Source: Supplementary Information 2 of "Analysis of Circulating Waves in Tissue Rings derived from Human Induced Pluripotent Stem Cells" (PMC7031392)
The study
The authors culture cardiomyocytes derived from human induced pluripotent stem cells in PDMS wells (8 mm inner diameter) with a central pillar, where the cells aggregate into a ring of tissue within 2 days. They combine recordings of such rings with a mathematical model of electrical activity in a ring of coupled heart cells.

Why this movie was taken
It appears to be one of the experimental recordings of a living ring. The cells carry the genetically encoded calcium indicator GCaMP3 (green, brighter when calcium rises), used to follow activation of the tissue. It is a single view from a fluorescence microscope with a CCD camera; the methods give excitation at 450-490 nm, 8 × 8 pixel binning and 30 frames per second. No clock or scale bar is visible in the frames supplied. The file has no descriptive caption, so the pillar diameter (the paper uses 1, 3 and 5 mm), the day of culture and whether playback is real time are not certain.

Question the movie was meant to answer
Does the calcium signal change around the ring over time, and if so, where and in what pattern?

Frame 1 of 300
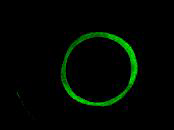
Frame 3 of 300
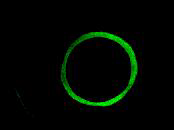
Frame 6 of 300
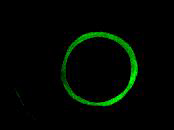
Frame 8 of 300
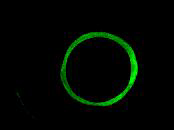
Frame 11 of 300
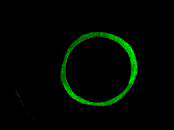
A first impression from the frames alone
Two waves in one loop keep equal spacing, with no long-short alternation. The kymograph shows evenly spaced activations of about 10.5 frames and similar strength throughout. Successive stripes belong to alternate waves, so unequal spacing would appear as a long-short rhythm, and none is visible. Nothing in the geometry requires two re-entrant waves to sit exactly half a lap apart in time. Equal spacing suggests an interaction, probably recovery-dependent conduction: a wave too close to its predecessor meets less recovered tissue and slows (established restitution principle, inferred here). The movie shows only the settled state. It therefore cannot distinguish active restoration from neutral persistence of an initially even spacing.

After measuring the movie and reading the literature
Waves circling heart-tissue rings keep equal time gaps
In the two multi-wave recordings available (one ring with two waves, one with three), circulating calcium waves pass each point at time gaps equal to within about half a percent; why they are equal was not tested, because no wave is ever displaced.

What could not be tested comes first. No movie shows a wave displaced and returning, and spontaneous spacing jitter is too near the noise to follow. The cause of the equal spacing is therefore inferred.

What is seen is clear. A ring of heart tissue can carry several circulating waves, and nothing in its geometry makes them share the lap equally; unequal waves would give each point a long-short beat. The main movie shows two waves running counter-clockwise for 14.3 laps, with no source or collision point. Treating each wave passage as one unit (13 per wave), alternate intervals differ by 0.013 +/- 0.017 frames out of 10.515, or 0.4 +/- 0.6 ms at the stated 30 frames/s. Synthetic shifts as small as 0.01 frames were recovered. The other testable movie, a larger ring with three clockwise waves, gives the same result over 10 laps. The third has one wave. So equal gaps hold in 2 of 2 multi-wave recordings, one ring each. They are equal in time, not in angle, since local conduction varies about threefold in the main ring.

The proposed cause is that a wave close behind its predecessor meets less recovered tissue and slows. A simple ring model with curves read by eye from the paper's simulated Fig. 2d erases a 60 ms inequality within a few laps, and keeps it for ever if speed is flat. The companion paper describes a spontaneous, disordered start, which makes inherited equality in two rings unlikely. Two measurements do not help. Across the three rings speed does not rise with interval (8.6, 10.6 and 12.5 pixels/frame at 11.5, 10.5 and 9.97 frames), although the rings differ in other ways. And the paper's predicted spacings fit the 3 mm ring but not the other two. I put recovery-dependent equalisation at about 65%, persistence of an even start at about 20%.

The paper maps these rings with roughly evenly placed waves (Fig. 2a) and assumes one spacing in Eq. 4 and Fig. 3a, but measures no equality. The nearest paper opened, a patient with two equidistant atrial waves, already reports the phenomenon, including 258/209 ms alternation after an ectopic beat. Another patient had lasting 210/225 ms alternation, so equality is not automatic.

Verdict: a real, tight regularity in two rings, of a known kind. What is new is its sub-percent measurement with two and three waves; the mechanism remains open.

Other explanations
(a) Neutral persistence of an already even spacing, about 20%. For: only a settled state is recorded; relaxation untested. Against: needs a fine coincidence in two rings (inference), and a strictly flat speed curve.
(b) Another equalising interaction (electrotonic, mechanical, or the drift toward threshold driven by pacemaker current, which the paper itself invokes for wave speed), about 10%. Not separable here.
(c) A periodic source with one-way block, giving equal gaps trivially, about 4%. Against: no source, collision or delay jump, all 36 steps positive in both multi-wave rings, seam included.
(d) Artefact or insensitive method, about 1%. Against: no repeated frames in any of the three movies; 0.01-frame shifts recovered; replicated with a different period and opposite direction.

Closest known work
PMC11165273 (opened), nearest: spontaneous double-wave atrial flutter in one patient, waves stated to be equidistant and regular at 230 ms; an ectopic beat gave 258/209 ms. Differs: clinical, two waves, no sub-percent test.
PMC8226329 (opened): two waves in one human atrial circuit with 210/225 ms alternation from non-equidistant waves; equality is not guaranteed.
PMC7070090 (passages only): same rings, up to three waves; two-wave rate 3.30 +/- 0.39 Hz on day 6 (2.85 Hz here). No spacing test in the passages read.
PMC10850789 (passages only): related closed-loop tissue; no spacing result seen.
PMC7031392: source.
Spacing relaxation through restitution is, to my knowledge, established theory; my searches found no open paper on it.
Left as new: the sub-percent measurement in one two-wave and one three-wave human stem-cell ring.

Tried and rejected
Reading relaxation from spontaneous deviations: jitter 0.020 versus 0.017 frames noise (main) and 0.019 versus 0.015 (MOESM3), too close to noise to follow over laps. Cross-ring speed against interval as a restitution test: came out in the opposite direction and is confounded. Phase-crossing timing failed; upstroke timing used. First injection run failed on a code error, rerun in a check. Lap-closure sums in a check are fixed by the labelling and not used; phase sums in checks are whole numbers by construction, so they give wave count only. MOESM3 amplitude difference of about 0.6 +/- 0.3% not convincing. MOESM1 has one negative delay step (-0.14 frames) in its small thick ring; not pursued.

